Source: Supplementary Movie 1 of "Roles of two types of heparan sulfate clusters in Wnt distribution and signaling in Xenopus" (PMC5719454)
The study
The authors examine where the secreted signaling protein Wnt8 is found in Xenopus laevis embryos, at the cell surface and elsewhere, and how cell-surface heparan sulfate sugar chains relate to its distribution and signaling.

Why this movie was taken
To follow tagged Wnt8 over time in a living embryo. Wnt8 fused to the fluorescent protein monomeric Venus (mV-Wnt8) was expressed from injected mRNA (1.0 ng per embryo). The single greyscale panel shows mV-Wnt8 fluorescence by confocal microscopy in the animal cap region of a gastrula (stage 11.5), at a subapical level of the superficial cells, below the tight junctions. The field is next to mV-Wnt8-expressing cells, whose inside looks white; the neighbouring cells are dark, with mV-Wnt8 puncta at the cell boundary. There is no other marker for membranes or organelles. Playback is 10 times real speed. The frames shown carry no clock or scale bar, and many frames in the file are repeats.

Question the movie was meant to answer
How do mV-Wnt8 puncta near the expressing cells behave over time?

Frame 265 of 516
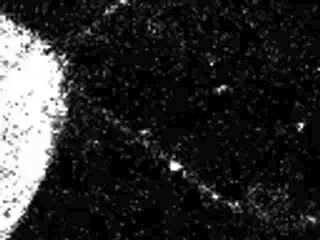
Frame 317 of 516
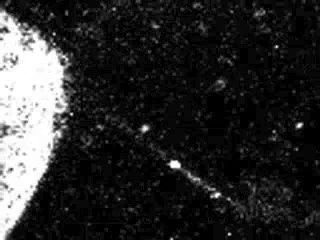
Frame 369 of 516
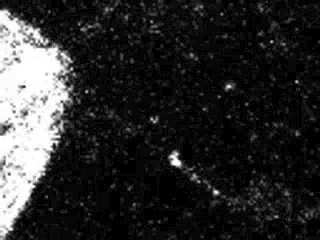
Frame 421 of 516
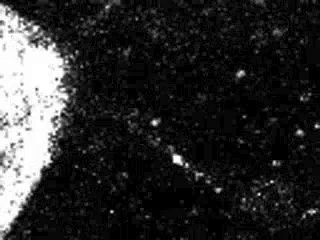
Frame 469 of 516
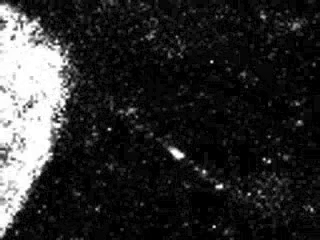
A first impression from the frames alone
Off-boundary puncta seem to shift together, away from the source, as the lobe forms. Seen in the contact sheets: between about 356 and 367 the near-boundary spot, the mid-cell punctum and probably the far punctum are all displaced by a similar small amount away from the source, while the two anchored boundary sites barely move. The lobe appears on the anchored cluster in the same window. The notes treat these as separate events. Inference: a brief cortical contraction or cytoplasmic flow in the receiving cell may carry vesicles together and pull membrane inward at the anchored site, so budding could be mechanically assisted. The sampling is sparse, the spots are few and their identities across views are not certain.

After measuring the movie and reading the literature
Wnt spots move near budding, coordination not shown
In one movie, four of five tracked Wnt8 spots moved outward by roughly 0.3 to 1 micrometre within about ten seconds of a bud appearing, but their staggered timing and later paths do not show that one shared push moved them.

First, what is missing or came out against the claim: there is one movie and one such event, no actin, myosin, membrane or cytoplasm marker, and the tests for a shared onset and for repetition at other lobe rises did not support a common push.

The first reader saw tagged Wnt8 spots in a receiving cell jump together, away from the producing cell, as a bud formed on the brightest boundary cluster. I tracked them in all 99 unique views, about 1.5 s apart, and subtracted the motion of the two anchored clusters.

The movements are there. Between views 56-58 and 61-63 the near, mid-cell and outer far spots moved 12.8, 9.2 and 8.6 px (about 0.7-1.1 um) with an outward component. At view 60, 4 of 5 tracks moved outward and 1 moved slightly inward. The bud is first clear at view 61, frame 365.

The togetherness is weak. The outer far spot shifts first (about view 57), the near spot around 59, the mid spot from 61-63 and then as a long ramp; separate onsets fit better than one. The near spot vanishes for a view and returns dimmer. The second far spot returns. Joint outward motion gives p=0.056 to 0.318 depending on settings, with 72% power for an 8 px push. Of five lobe rises, only one had three spots moving outward, and one more had two of two.

Some measurements go the other way. Far-spot motion correlates with lobe rise (r up to 0.40), falling to 0.20 without this event; near-second-far and far-far correlations are high over 15 overlapping windows; the source edge shifts 2 px, about its view-to-view noise. So a weak push is not excluded.

The mechanical reading is untested and not supported. The bud points almost straight up, and once detached it moves towards the source side while the mid spot stays put.

Fig 7a and the movie description report the budding and mark two internal puncta; the passages I found say nothing about their joint movement. Figs 2, 5 and 6 hold only static live panels. The nearest paper opened, in zebrafish, shows fragments leaving persistent Wnt8 signalosomes; coordination with other vesicles would be the new part, and it is not established here.

My conclusion: ordinary, independent spot movements overlapping the published budding event, about 70% likely (inferred). Tracking many buds with an F-actin or myosin marker would decide it.

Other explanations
1. Brief flow or cortical contraction moving spots and aiding the bud: about 13%. For: 4 of 5 tracks outward near view 60, lobe at view 61, small source-edge and A1 shifts in the same window. Against: staggered onsets, directions from 21 deg above to 32 deg below horizontal, lower-right spot opposite, diffuse patch not clearly moved (+1.6 to -1.1 px in x, noise up to 2.7), lobe points nearly straight up, no repeat with the other lobe rises.
2. Identity swaps or focal-plane change: about 12%. For: near vanishes for a view; two spots at the far site; one optical plane. Against: mid is bright and continuous; brightness steady in views 54-67.
3. Sample drift: about 3%. Anchors are steady in the window and slow drift was subtracted.
4. Repeated or compressed frames: about 2%. Views were de-duplicated and shifts persist over several.

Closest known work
Nearest opened: PMC4163645 (passages). Same: time-lapse of Wnt8 signalosomes in zebrafish, where fragments are internalized and the main cluster stays. Differs: the passages describe no coordinated vesicle shift or contraction. What would be new is only the coordination with budding, and that is not established here.
PMC8139832 (passages opened): Wnt8 dynamics in Xenopus; vesicle incorporation mentioned and excluded; no collective motion in what I read.
PMC3888416 (passages opened): Wnt8a on filopodia; different process.
PMC9845747 (not opened, abstract): stop-and-go endosome movement; fits the single-spot motions.
PMC6264906 (not opened, abstract): cortical contraction drives cytoplasmic flow in starfish oocytes; the proposed mechanism exists elsewhere.

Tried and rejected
Tests needed and outcome: (a) real displacement against anchors: passed for near, mid, F1. (b) Common onset: failed (separate onsets preferred). (c) Joint motion beyond shuffled tracks: not reached, p 0.056-0.318 depending on settings. (d) Coupling to other lobe rises: failed for near and mid; positive for far only when this event is included. (e) Positive control and power: anchors detected; 72% power for 8 px. (f) Source-edge step: -2.1 px, about the size of view-to-view noise, so not decisive; this corrects my earlier statement that the edge shows no step. (g) F-actin, myosin, membrane or cytoplasmic marker, other movies: cannot be run.
Rejected as main cause: bulk drift, repeated frames. Not rejected: a weak local push, identity swap of the near spot.

